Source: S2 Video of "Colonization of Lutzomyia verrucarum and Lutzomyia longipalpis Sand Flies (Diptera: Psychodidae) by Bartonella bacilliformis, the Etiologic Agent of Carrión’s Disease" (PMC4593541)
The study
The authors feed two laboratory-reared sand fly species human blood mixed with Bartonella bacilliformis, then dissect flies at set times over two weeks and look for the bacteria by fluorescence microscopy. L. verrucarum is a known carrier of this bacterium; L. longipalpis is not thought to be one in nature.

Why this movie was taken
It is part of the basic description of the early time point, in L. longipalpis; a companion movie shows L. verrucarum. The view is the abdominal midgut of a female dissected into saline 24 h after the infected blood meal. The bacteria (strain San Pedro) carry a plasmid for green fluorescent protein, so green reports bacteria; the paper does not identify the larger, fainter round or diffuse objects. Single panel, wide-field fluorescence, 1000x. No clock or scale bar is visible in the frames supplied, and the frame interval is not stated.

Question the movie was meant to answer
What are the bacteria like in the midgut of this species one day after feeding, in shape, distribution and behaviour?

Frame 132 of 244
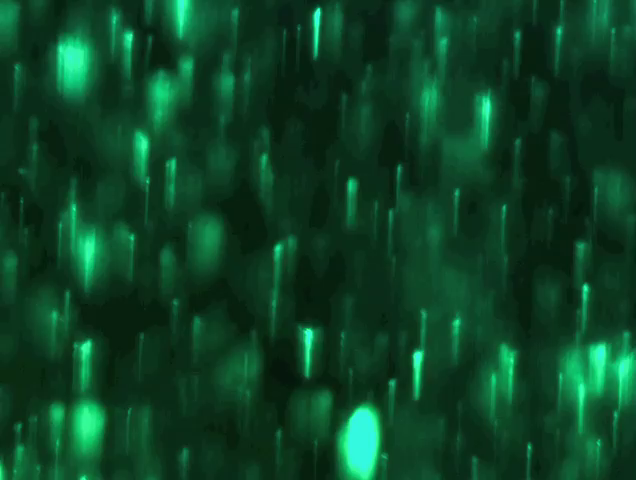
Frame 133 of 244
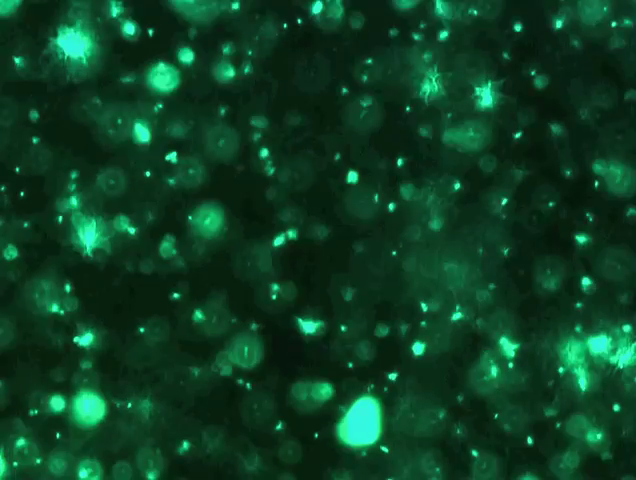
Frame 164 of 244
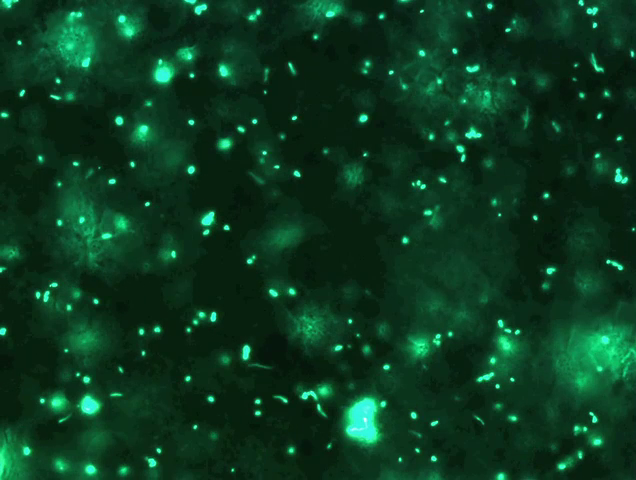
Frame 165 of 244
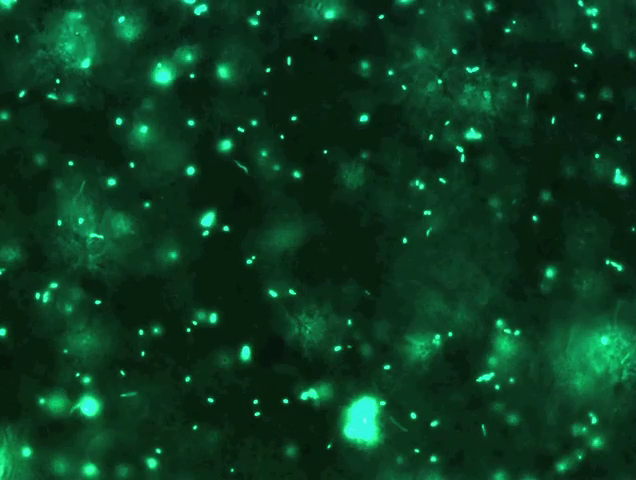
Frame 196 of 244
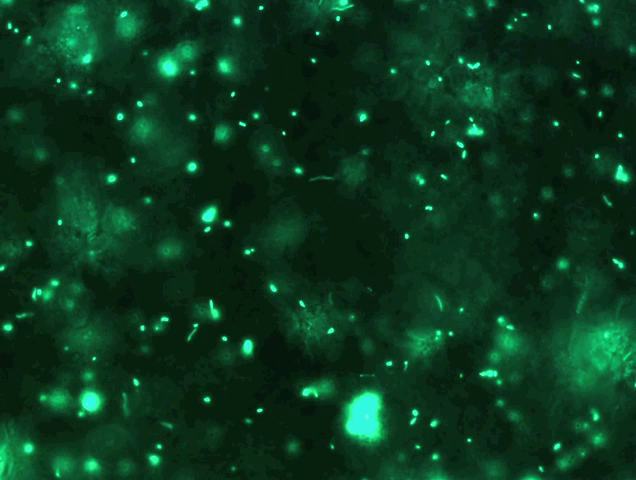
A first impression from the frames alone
A spiky clump resolves into a tree of curved, forking fluorescent strands. Seen: at the focus of frames 146-153 strands curve, fork and reach toward a neighbouring body. After refocus the same place is a haze with a branched pattern and bacteria on or over it. Short rods would not fork. Inference: fibrin, peritrophic material, precipitated meal protein, bacterial extracellular matrix or another microbe. Why it shines in the GFP channel is unexplained: autofluorescence, bound GFP released from lysed bacteria, or light scattered from nearby bacteria are all possible.

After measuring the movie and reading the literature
Branching glowing stars in a sand fly's gut
One day after an infected blood meal, the gut contents of one sand fly hold star-shaped clumps with thin, curved, forking arms that glow like the green-labelled bacteria; they are real objects, but what they are made of is unknown.

The deciding tests, uninfected and non-GFP meals with stains, cannot be run on these films, so what the stars are made of stays open. Their form is as the first reader described. At frames 144-153 the left clump has a bright stem and curved arms that fork, and one thread reaches a round body beside it. After refocus a fainter branched pattern remains at the same place. Seven stars were counted by eye in this one gut, four of them in this field.

They are not noise or a lens pattern. Four of four measured stars have 11 to 31 branch pixels; six of six control patches, including discs and a ring, have at most six. The margin is narrow for the left star, whose outline breaks into pieces. Its strand map repeats in place between halves of the still interval (0.96) but not six pixels away (0.19); the other stars were not tested this way.

The strands of the left star are about as wide as the image of one bacterium. Of two arms traced, the thread to the neighbour is smooth, but the upper-left arm has a bright node partway along. Bacteria in some arms, and in the overexposed cores, are therefore not excluded.

By eye, several arms curve around dark rounded gaps. I infer that material has gathered between packed blood cells; there is no phase-contrast view to confirm it. Fibrin networks have been imaged in mosquito blood meals, but here the Methods argue against fibrin: citrate blood, cells washed three times, then serum heated at 56 C for an hour. White-cell DNA traps are weakened by a trap-destroying nuclease in this fly's saliva. Bacterial matrix, torn fly tissue and another microbe remain open. Stars and bacteria have the same colour through this filter, so the glow does not decide.

Repetition is limited. One of two other movies, L. verrucarum at 48 h, has one small spiky clump and one fringed body but no long tree. None appeared in the 25 frames viewed of L. verrucarum at 24 h. Figure 2C, also L. longipalpis at 24 h, holds an unlabelled star with short arms, possibly from the same fly.

The paper's text does not mention these objects, and ten searches found no matching report. The likeliest account is ordinary: meal residue carrying green signal. A scaffold coated by bacteria or their products is possible but untested.

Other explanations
1. Fibrin in particular: about 12%, included in the 50%. For: ray-like strands between cells; fibrin networks are imaged in mosquito blood boluses. Against: citrate-anticoagulated blood, cells washed three times and resuspended in serum heated at 56 C for 1 h, so very little fibrinogen or active thrombin should remain (established knowledge). Platelet carry-over is possible.

2. Bacterial aggregates with matrix, or chains of rods: about 25%. For: same colour as bacteria, same width, bright node in 1 of 2 arms; B. henselae forms aggregates and biofilm in vitro (abstracts). Against: the thread to the neighbour is not beaded (1 of 2 arms). Cores are too bright to resolve.

3. DNA traps or lysed white cells: about 8%. For: removal of white cells is not stated. Against: L. longipalpis saliva carries a nuclease that destroys such traps (abstract).

4. Peritrophic fragments, fine tracheal branches or other fly tissue: about 10%. For: dissection can tear tissue; a stem with side branches resembles a trachea. Against: separate small stars lying among meal contents.

5. Another microbe (fungus or filamentous bacterium): about 5%. Against: arms pass into haze and webbing, no septa seen; too short a time to test growth.

6. Defocus or lens pattern: about 2%. Against: other bright bodies in the same frames give discs or rings (6 of 6 controls have fewer branch pixels), and each star differs.

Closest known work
Nearest opened: PMC11410810 (passages). SEM of mosquito midgut boluses 30 min to 4 h after feeding on mice shows fibrin networks, with fibrinogen between red cells. Same: strands among red cells in a gut meal. Different: mosquito, natural blood, electron microscopy, no bacteria. Left as new: only that branched, green-fluorescent stars occur in a sand fly gut at 24 h after a heated-serum meal with GFP bacteria; a new substance or mechanism is not shown.
PMC4593541 (source, opened): a star in Fig 2C without comment.
PMC4452187 (passages opened): peritrophic matrix in four sand fly species; no stars in the passages read.
PMC6418236 and PMC8070961 (abstracts only): B. henselae biofilm in vitro; the second says biofilms form in the cat flea.
PMC3916414 (abstract only): L. longipalpis saliva destroys neutrophil DNA traps.
Ten searches on sand fly or Bartonella aggregates, autofluorescence and extracellular traps found no report of branched GFP-bright stars.

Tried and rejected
Colour ratio to separate autofluorescence from GFP: nearly equal for all classes, uninformative. Fading: frames 170-244, tree 92.5 to 80.4, haze 57.2 to 52.8; the bacteria mask was biased because it was chosen from late frames, so no bleaching comparison is claimed. Absence of beading as a general rule: withdrawn, since 1 of 2 traced arms has a bright node. Spot density: detector contaminated by strand texture. Defocus pattern rejected. Physical size not claimed. A difference between species is not claimed: one movie each per time point.

